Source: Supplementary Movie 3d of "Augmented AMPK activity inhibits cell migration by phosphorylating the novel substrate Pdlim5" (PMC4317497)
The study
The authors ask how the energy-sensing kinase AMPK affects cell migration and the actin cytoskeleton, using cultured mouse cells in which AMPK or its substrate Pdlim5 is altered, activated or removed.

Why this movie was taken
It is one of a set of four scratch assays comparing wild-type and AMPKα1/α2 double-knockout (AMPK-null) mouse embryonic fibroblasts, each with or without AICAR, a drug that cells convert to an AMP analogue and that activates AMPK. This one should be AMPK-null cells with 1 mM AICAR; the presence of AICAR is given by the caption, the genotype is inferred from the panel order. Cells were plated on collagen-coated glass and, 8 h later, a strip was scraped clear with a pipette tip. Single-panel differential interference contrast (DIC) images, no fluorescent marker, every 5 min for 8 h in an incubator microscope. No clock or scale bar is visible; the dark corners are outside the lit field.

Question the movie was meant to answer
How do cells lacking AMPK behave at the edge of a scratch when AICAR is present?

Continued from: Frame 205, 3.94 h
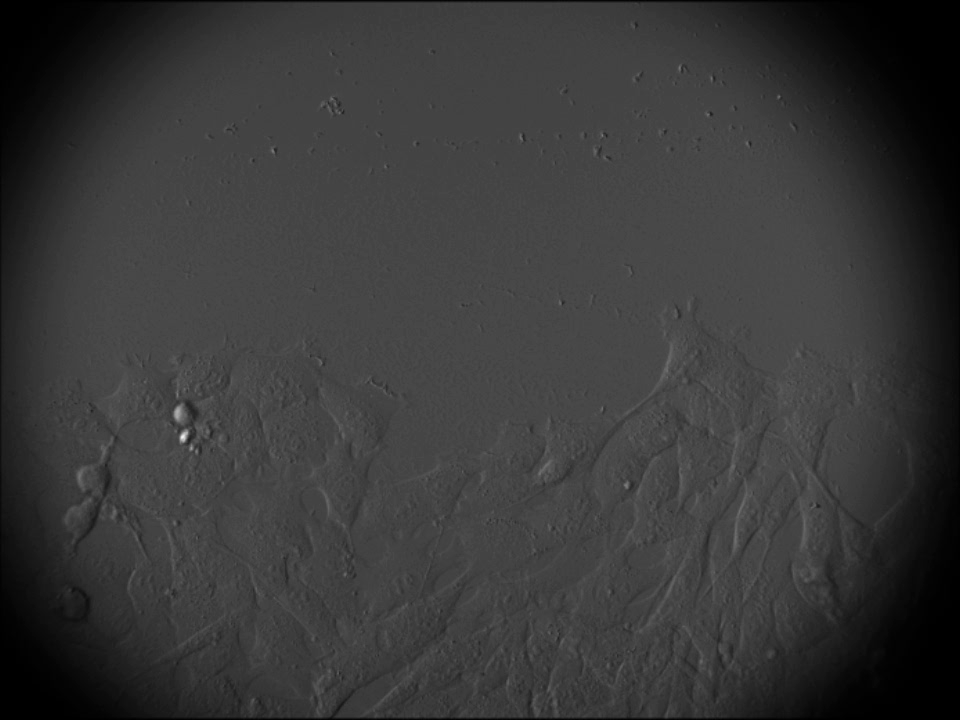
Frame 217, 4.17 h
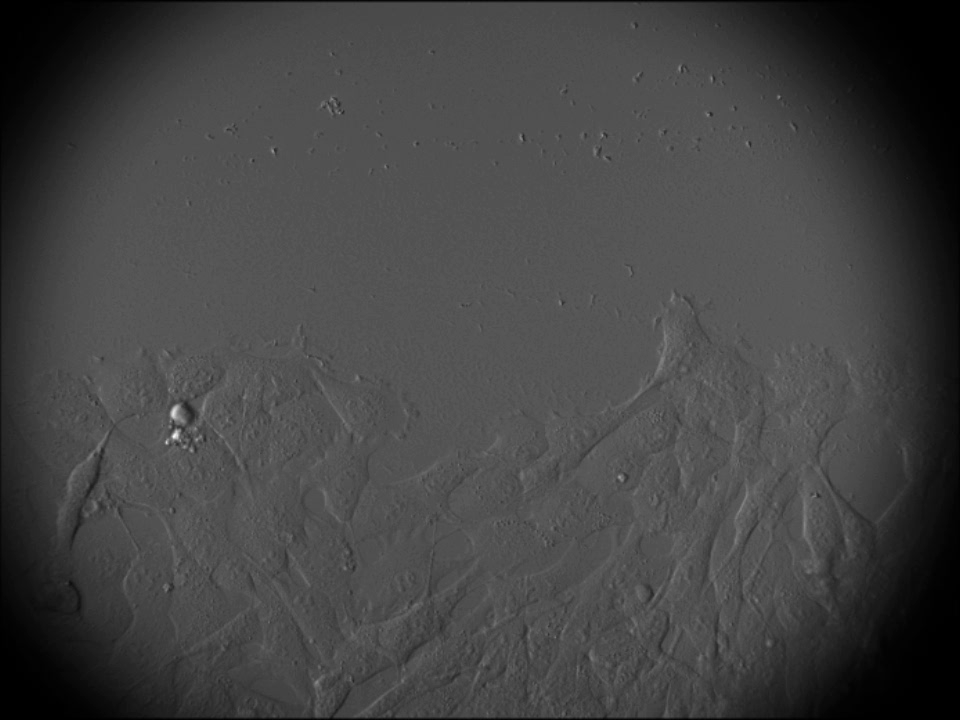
The front changes mainly by spreading and by cell bodies catching up, with little new distance gained. At the wedge, the granular body moves up into the knobbed stalk, which thickens into a blunt, ruffled head while its tip gains almost nothing. Myosin II is probably drawing the body up behind adhesions the tip has already made, though the long concave border still ties the cell back toward the bay. To its right, a neighbour opens a broad ruffled fan, and the left-centre group turns its pointed right corner into a rounded, ruffled lamella.

The thick daughter beside the bay now flattens into the edge, completing respreading more than an hour after it was born and well after its sister. The left-edge daughters lose their roundness by 4.06 h and stretch end to end into a slender spindle by 4.17 h, so cortical relaxation is under way. The lower part of the apoptotic cell fragments further, still uncleared. The right-hand pocket stays open, so the surrounding cells are not yet protruding into it effectively.

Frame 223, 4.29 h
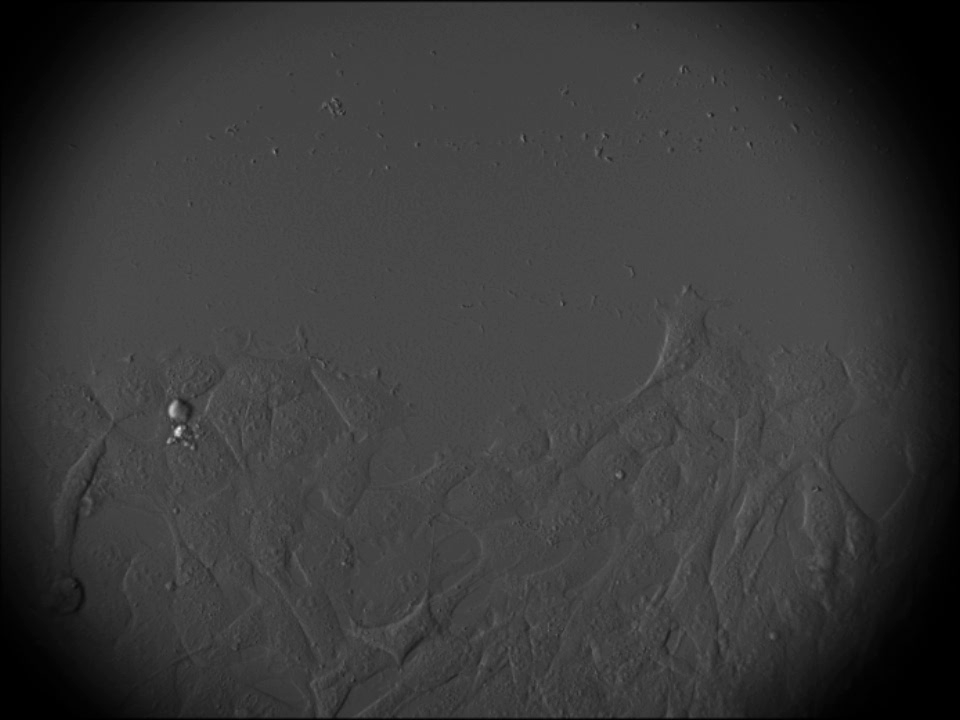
The wedge's lead cell is now anchoring its head more widely, with little gain in distance. The blunt head flares into three ruffled points, including a new thin process on the right, while the tip moves forward only slightly. Smooth concave edges between the points fit actin protrusion at separate adhesions with contractile tension between them. The strand tying this cell back to the bay looks thinner, so its rear may be starting to give way, but it has not released. The fan on its right becomes rounder without clear advance, and the left-centre cells mainly rearrange ruffles at their right corner.

Deeper in the sheet, a fibroblast draws in its edges to become a thick star with concave sides and pointed arms, leaving clearer spaces around it. Contraction between adhesions that still hold would give this shape, and so would the start of mitotic rounding with the arms as lingering attachments; one frame does not separate them.

The left-edge daughters remain slender rather than fully spread, the apoptotic cell is still uncleared, and the right-hand pocket stays open.

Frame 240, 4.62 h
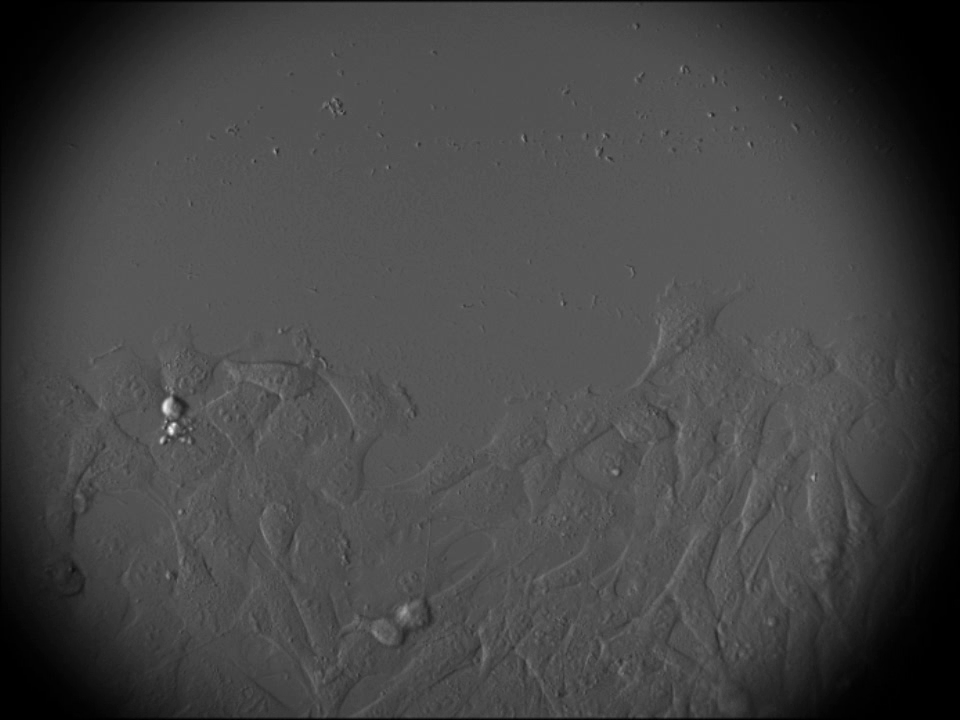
The thick star-shaped fibroblast deep in the sheet has probably divided. It loses its pointed arms and becomes a compact lens by 4.56 h, then appears as two adjoining rounded bodies by 4.62 h, which favours mitotic entry over simple contraction. No full sphere was caught, so it may have divided while incompletely rounded; matched respreading would confirm this.

At the wedge, the lead cell converts its three points into a broader ruffled sheet plus a longer process on the right, again with almost no forward gain. Its tie to the bay still holds, probably restraining the body. The bay cells creep forward, and at the left a cell beside the apoptotic remnant pushes out a fan.

Two cells suddenly thicken: one at the left-centre edge, behind a smooth concave border, the other just behind the bay. Either retraction or mitotic entry is possible. The left-edge daughters finally flatten further, but the right-hand pocket remains open.

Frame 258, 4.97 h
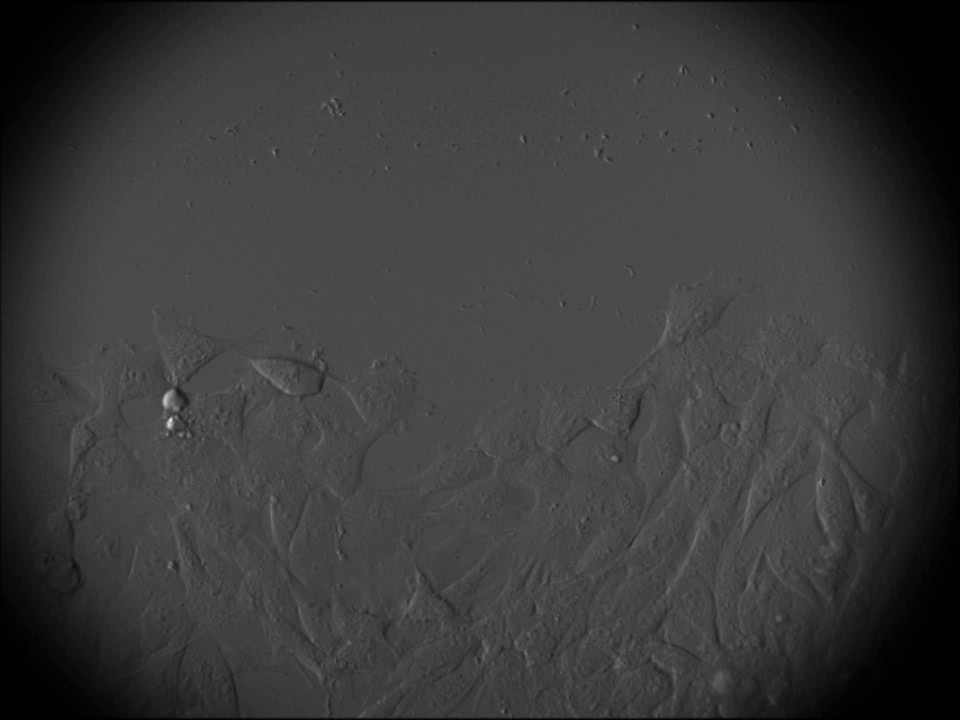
The deep pair behaves like newly divided cells. Both bodies turn angular by 4.73 h and are largely flattened by 4.97 h, one as a triangle with pointed arms. This strongly supports mitosis, with cortical tension falling as new adhesions stretch each daughter, presumably without AMPK.

The left-centre edge cell draws into a compact, tapered oval and leaves bare spaces beside it. It still has strands at its ends and has not become spherical, so mitotic entry is likely but unproven. Beside the apoptotic remnant, its neighbour narrows and pushes a pointed lamella forward, probably gaining ground as its lateral contacts weaken. The left-centre's right-hand cell broadens into a ruffled fan.

At the wedge, the lead cell's head reshapes with little gain, still tied to the bay, while the fan to its right advances modestly. The thickened cell behind the bay steepens along one side without rounding, favouring retraction. The right-hand pocket persists but appears slightly smaller, and the apoptotic cell remains uncleared.

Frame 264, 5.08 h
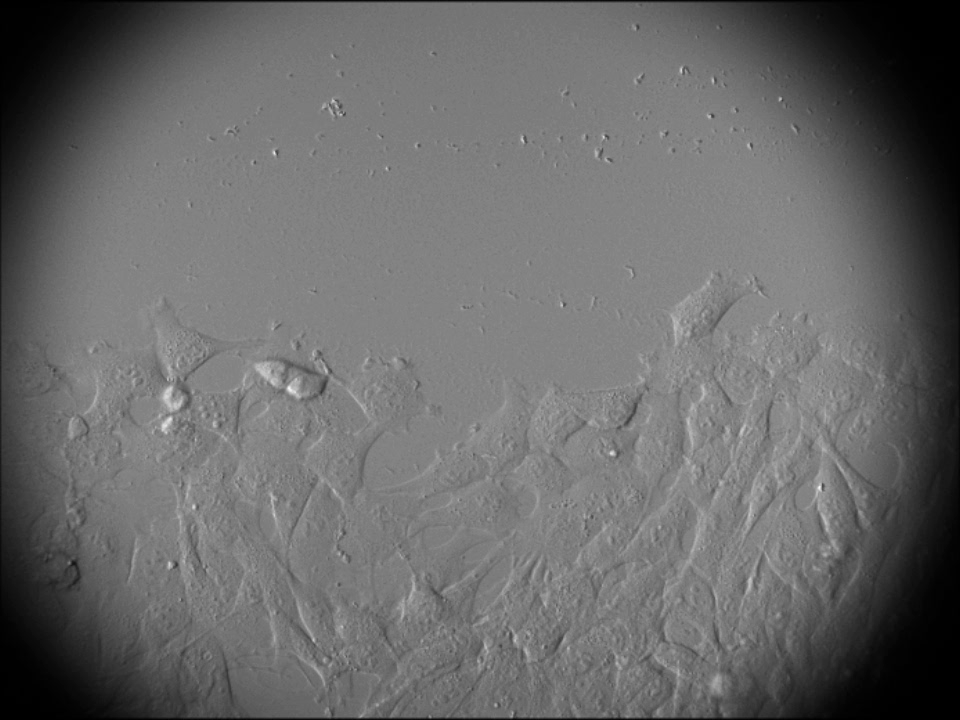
The left-centre edge cell has divided, confirming the mitotic entry I called likely. Where one tapered oval lay at 4.97 h, two thick bodies now sit end to end with a clear cleft between them. No full sphere was seen, and the outer daughter still tapers to a point, so some adhesions probably held through division. Cytokinesis again proceeds in AICAR, presumably without AMPK.

At the wedge, the lead cell finally loses its long tie to the bay. Its rear strand is gone and its body is narrower and more sharply outlined, probably because myosin II pull broke the rear adhesions. The cell also withdraws its front left corner, and its tip gains no distance, so the release has not yet become a forward surge. Small ruffles now appear along the edge of the cell behind, where the strand had been.

The cell beside the apoptotic remnant narrows its tip and edges forward slightly. The right-hand pocket persists. Brighter illumination sharpens cell texture, so newly visible granules need not mean physiological change.

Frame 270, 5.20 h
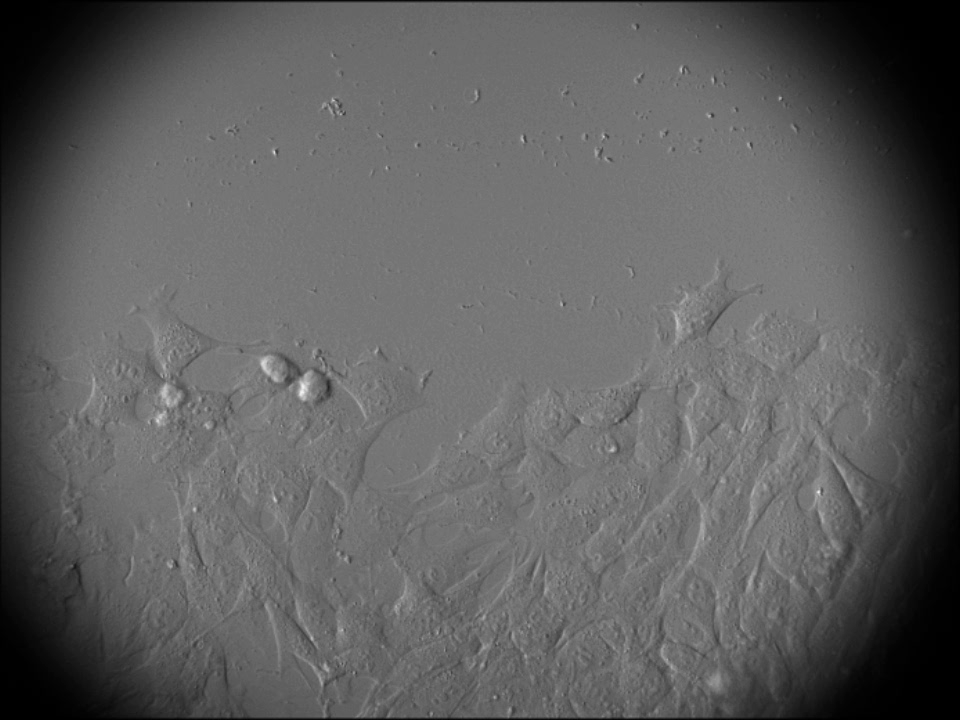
The left-centre daughters are completing their separation while cortical tension still holds them rounded. The two thick bodies lie farther apart and are now almost spherical, joined only at a narrow contact, and the outer daughter has lost its taper. The adhesions I thought had survived division have therefore largely let go or retracted, and respreading has not begun.

At the wedge, the lead cell again turns its broad head into a star: one sharp tip edges forward, a thin arm persists on the right, and short processes appear on the left. The membrane between them pulls back into concave arcs, and the body hardly moves, so losing the rear tie has still not produced a surge. The left-centre's right-hand fan likewise draws into pointed corners, while the leftmost lead cell extends a side spike. Actin protrusion probably persists at a few adhesions as contraction pulls the edge inward between them.

The right-hand pocket remains open, now with small ruffles along its borders, suggesting neighbours are beginning to protrude into it.

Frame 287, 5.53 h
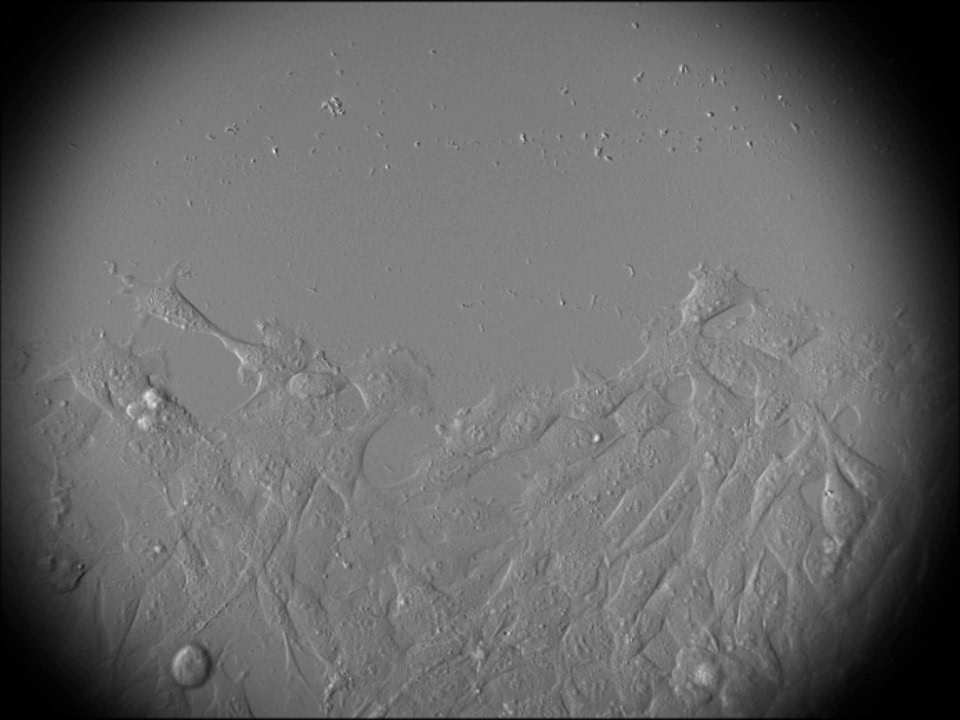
The leftmost lead cell breaks from its neighbours and truly translocates. By 5.41 h it has lost contact with the cells around the apoptotic remnant, opening a wide bare space, and its granular body moves forward into a slender form. Its tail still reaches the nearer left-centre daughter. Its lateral contacts probably yielded under front traction and myosin II tension. The neighbour carrying the still uncleared remnant recoils the other way.

The left-centre daughters respread one after the other. By 5.41 h the one nearer the lead cell is spread and ruffled while its sister is still thick; by 5.53 h the sister has become a flat oval, so cortical tension falls in both within about 20 minutes of their separation. The right-hand cell beside them rebuilds a broad fan, and bay cells reach toward it, nearly enclosing the bare notch between the groups.

At the wedge, the lead cell's body moves up behind its adhesions as the star gives way to a blunt, ruffled head, but its front gains nothing. The right-hand pocket shrinks to a remnant as its neighbours spread into it. Deep at the left, another fibroblast becomes spherical by 5.41 h, probably entering mitosis; no daughters appear yet.

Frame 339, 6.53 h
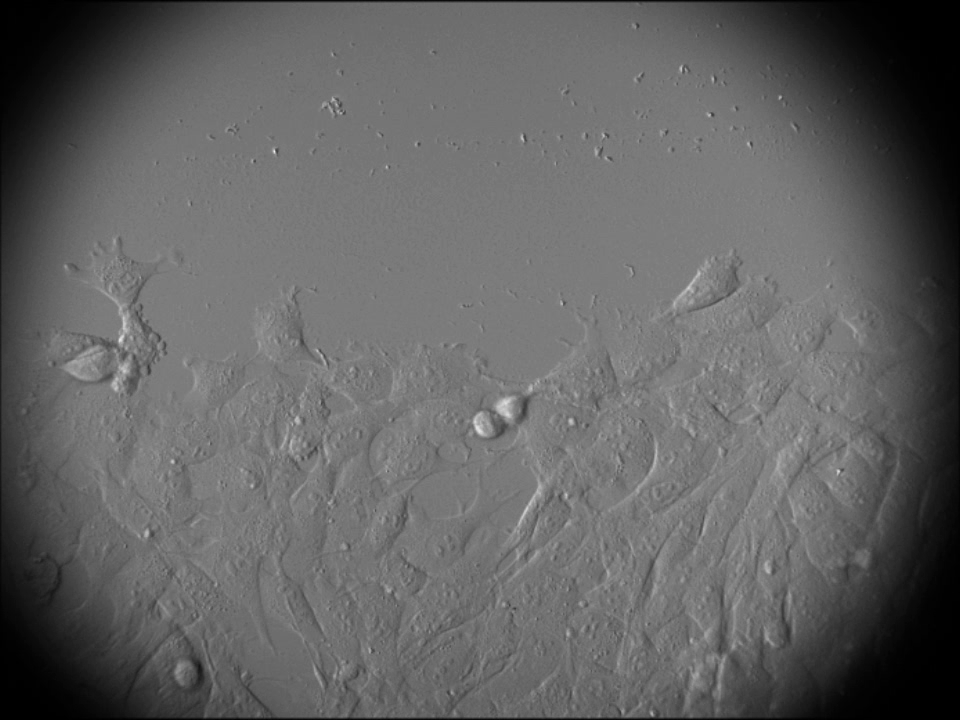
The front is evening out as cells spread into its recesses. Bay cells and the left-centre cells' right flank join into a nearly continuous margin, and the notch between them largely disappears. The last of the right-hand pocket also closes, so local protrusion now outweighs the tension that held it open. At the wedge, the lead cell narrows at its rear and shifts modestly forward, with its neighbour's fan alongside.

A bay cell thickens by 6.03 h, becomes a tailed teardrop and is two round daughters by 6.53 h: mitosis again. The deep-left sphere shows a cleft by 6.03 h, so it has probably divided too, though its daughters are hard to follow.

The leftmost lead cell's tail thins until it releases, between 6.32 and 6.43 h, yet its body does not surge. Behind it, a cell beside the apoptotic remnant reaches up and touches the lead cell as a smooth, thick body at 6.32 h, then contracts into a blebbed column by 6.43 h. High cortical tension can raise blebs on a living cell, and early death looks similar, so its fate is open. Its lens-shaped neighbour stays thick.

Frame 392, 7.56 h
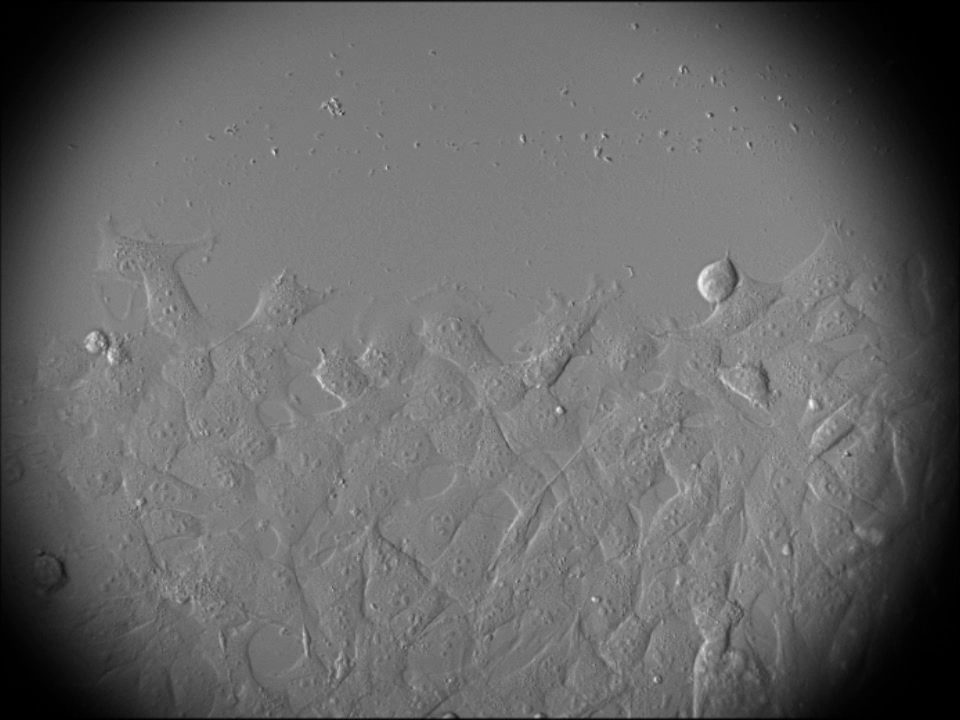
Spreading in the middle of the front, more than at the wedge, now carries the sheet forward. Cells across the former bay push broad ruffled lamellae well into the gap with their bodies following, so the recess fills further. At the wedge, the lead cell narrows by 6.88 h, stays tapered through 7.38 h and becomes a nearly smooth sphere by 7.56 h. Mitotic entry is likely, suspending its advance, while a neighbour to its right extends a pointed lamella.

The bay daughters flatten over roughly 40 minutes. The lens-shaped cell at the left becomes two bodies by 6.88 h, so it too was probably mitotic; they then thin out. Beside it, the blebbed cell recovers: its blebs are gone by 6.65 h and it is broadly spread by 6.88 h, so they marked a brief contraction, not death. Lying between the leftmost lead cell and the sheet, it bridges the bare space and ends the lead cell's isolation. The smaller apoptotic remnant persists.

Two cells, at the left-centre and below the wedge, thicken abruptly behind bare space, suggesting retraction. Presumably AMPK-null cells thus still advance in AICAR.

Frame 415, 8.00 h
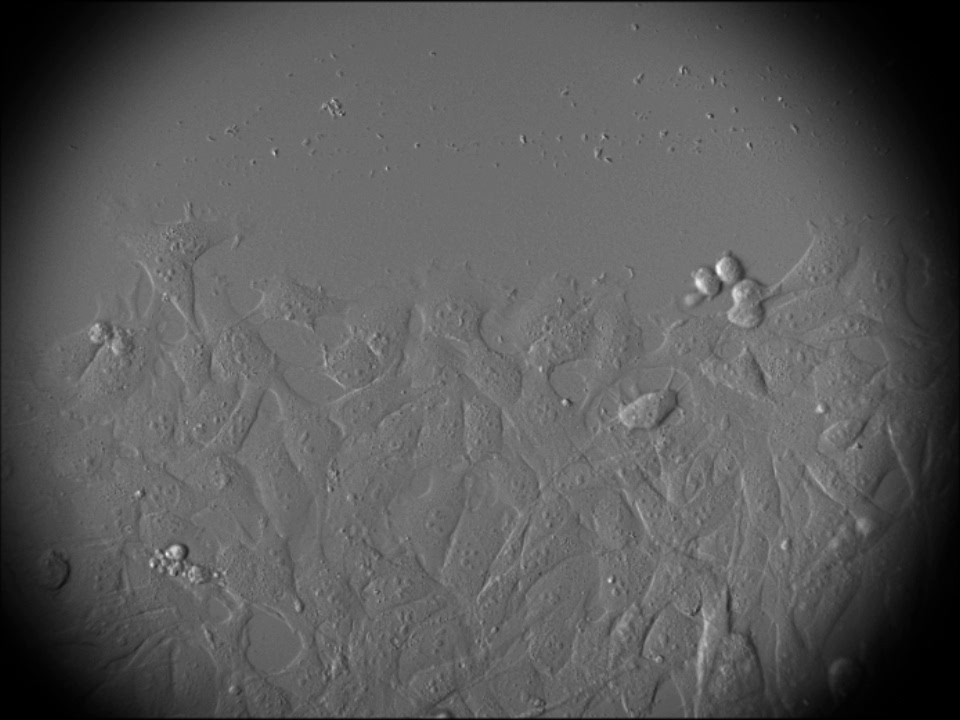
Two neighbouring cells at the wedge divide within minutes of each other. The lead cell stays spherical until 7.92 h, while the cell behind it draws into a thick lens. By 8.00 h the sphere has become two round bodies and the lens two lobes still joined at a cleft, probably late cytokinesis. Small blebs beside the lead pair fit cortical tension during division, though respreading would be needed to confirm that both daughters survive. Below them, another cell gathers into a thick oval with radiating retraction fibres, likely entering mitosis. The triangular cell nearby flattens without rounding, supporting simple retraction.

Deep at the left, a granular cell breaks into refractile blebs from about 7.67 h, probably apoptosis.

At the left end, the lead cell shifts along the front and a little forward, and the cell that had blebbed follows close under it, its own rear drawn out into a narrowing tail. The middle keeps spreading broad, ruffled lamellae. After 8 h the strip remains open, but the front has clearly advanced, by about 30% of the height of the imaged field. Presumed AMPK-null cells therefore migrate and divide in AICAR; whether it slows them depends on comparison with the untreated cells.

